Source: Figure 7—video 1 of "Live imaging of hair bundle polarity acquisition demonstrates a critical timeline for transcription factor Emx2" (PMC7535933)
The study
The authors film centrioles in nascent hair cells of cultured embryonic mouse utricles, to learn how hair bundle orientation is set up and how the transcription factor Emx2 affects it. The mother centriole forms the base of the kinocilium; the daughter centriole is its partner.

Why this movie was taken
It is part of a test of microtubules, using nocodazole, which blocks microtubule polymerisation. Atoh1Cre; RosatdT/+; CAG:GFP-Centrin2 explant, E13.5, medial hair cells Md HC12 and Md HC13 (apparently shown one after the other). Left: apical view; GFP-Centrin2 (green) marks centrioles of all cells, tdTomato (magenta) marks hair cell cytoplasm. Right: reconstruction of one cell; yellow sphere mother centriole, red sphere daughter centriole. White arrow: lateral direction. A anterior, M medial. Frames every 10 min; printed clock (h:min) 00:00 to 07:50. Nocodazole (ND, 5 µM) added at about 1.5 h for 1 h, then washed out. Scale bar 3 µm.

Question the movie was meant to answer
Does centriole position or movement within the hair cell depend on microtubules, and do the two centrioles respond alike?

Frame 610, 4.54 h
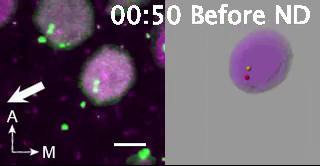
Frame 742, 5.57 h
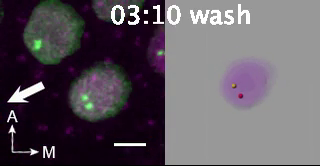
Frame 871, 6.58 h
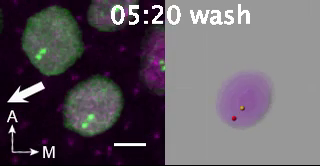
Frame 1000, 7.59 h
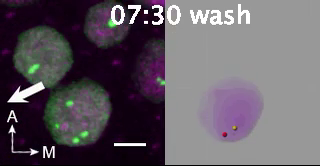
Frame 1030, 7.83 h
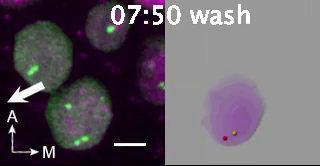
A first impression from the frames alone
The two filmed cells appear to be adjacent cells in one explant: HC13's anterior-lateral neighbour is HC12, and HC12's posterior-medial neighbour is HC13. Seen: at matching clock times the neighbour repeats HC12's centriole history. It has one central spot at 02:10-02:20, a wide lateral-medial pair of about 1.3 µm with a pointed posterior cell tip at 03:40, and a closed rod at 04:10 and 07:30-07:50. HC12's posterior-medial neighbour likewise repeats HC13: an anterior-posterior pair at 00:50, a slanted pair at 01:40-01:50 and 02:40-02:50, and an anterior-posterior pair again at 03:40. The pair-to-pair offset after washout is about 4.5-4.8 µm medial and 5.4-5.6 µm posterior in both crops. Inference: the neighbour counted in my summary as an extra responding cell is HC12 counted twice, so this movie holds two responding cells from one drug exposure. The gain is that differences between the two cells cannot come from different drug timing, and each cell is imaged in two crops.

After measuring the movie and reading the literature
Both filmed hair cells are neighbours in one explant
The two hair cells shown one after the other are close neighbours filmed at the same time in one cultured inner ear, so each appears in the other's picture, and the paper's own overview figure already shows them side by side.

When nocodazole is added to the embryonic utricle, the centrioles of young medial hair cells leave the lateral edge for the cell centre, and after washout they return with the daughter leading. The movie shows this in two cells, HC12 and HC13, one after the other. The first reader proposed that they are neighbours in one explant, so that the extra responding cell beside HC13 is HC12 again.

That is right for this pair. I enlarged the HC12 clip by the ratio of the scale bars and registered it on the HC13 clip at equal clock times, with all labels masked. Forty-seven of 48 frames independently chose the same offset within a few pixels. With fine detail in the green channel, the time-summed correlation has one sharp peak of 0.64, against 0.15 for the next. It falls to about 0.4 when the clips are shifted by one 10 min frame and 0.22 when shifted by an hour; two unrelated pairs give about 0.15. HC12's centrioles agree between the two clips to a median 0.12 µm in 48 time points.

Some measurements were weaker. HC13 lies at the edge of the HC12 clip, so its centrioles could be compared in only 11 of 48 time points, agreeing to 0.35 µm. The equal clock time is the single best match in 21 of the first 22 frames but 29 of 48 overall, since later the centrioles hardly move. Neither result favours another pair of cells.

So the movie holds two named responding cells from one drug exposure, and differences between them cannot be put down to different clock times of drug addition. Equal local drug concentration is inferred and untested.

The paper already shows this. Figure 7A marks HC10 to HC13 in one explant, with the HC12 and HC13 boxes overlapping at a corner. The passages I read do not comment on it. A small discrepancy appears: Figure 7A puts the HC13 box anterior-lateral of HC12, the reverse of the movie. The three other hair cells around HC12 in the movie match the surroundings of the box labelled HC13, while Figure 7G and its supplement agree with the movie. The two labels are probably exchanged. Spacing on the figure's bar is about 1.7 times that on the movie's, which I could not resolve.

The finding is correct, useful for counting cells properly, and ordinary. It says nothing new about how centrioles move. Counts in the paper are per hair cell; I found no number of explants.

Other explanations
1. Different explants with similar drug responses. Would explain a shared inward and outward movement, but not one offset in 47 of 48 frames, a zero-lag maximum and matching outlines; 2 of 2 unrelated pairs fail. Below 1%.
2. Registration produced by shared overlays (arrow, axes, bars, clock). They were masked, and fixed graphics would align equally at every lag, yet r drops from 0.64 to 0.22 at ±60 min. Below 1%.
3. Same explant, different pair of cells. Against: outline overlay, centriole agreement, mosaic joining without a seam in the cells. Below 1%.

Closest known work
PMC7535933 (source; opened, passages read, figures viewed): same cells, same experiment; Fig 7A already shows them side by side in one explant. Left as new: only the registration proof and the apparent label exchange. It is the only paper I opened. Searches gave background on hair-cell orientation (PMC5388538, PMC8129141, PMC10202454; abstracts' openings only), none about this recording.

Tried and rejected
Whole-image correlation without high-pass filtering was high at all times (mismatched mean 0.77, maximum 0.92; matched time best in 10 of 24), because cell blobs dominate, so it gives the offset but not the time. Late frames alone do not fix the time match. Fig 2 HC1 vs HC2 showed a moderate, non-unique peak and was not taken as a match. A statement in my first draft contrasting how the two cells' centrioles pair centrally was dropped: both pairs come close at 02:10.

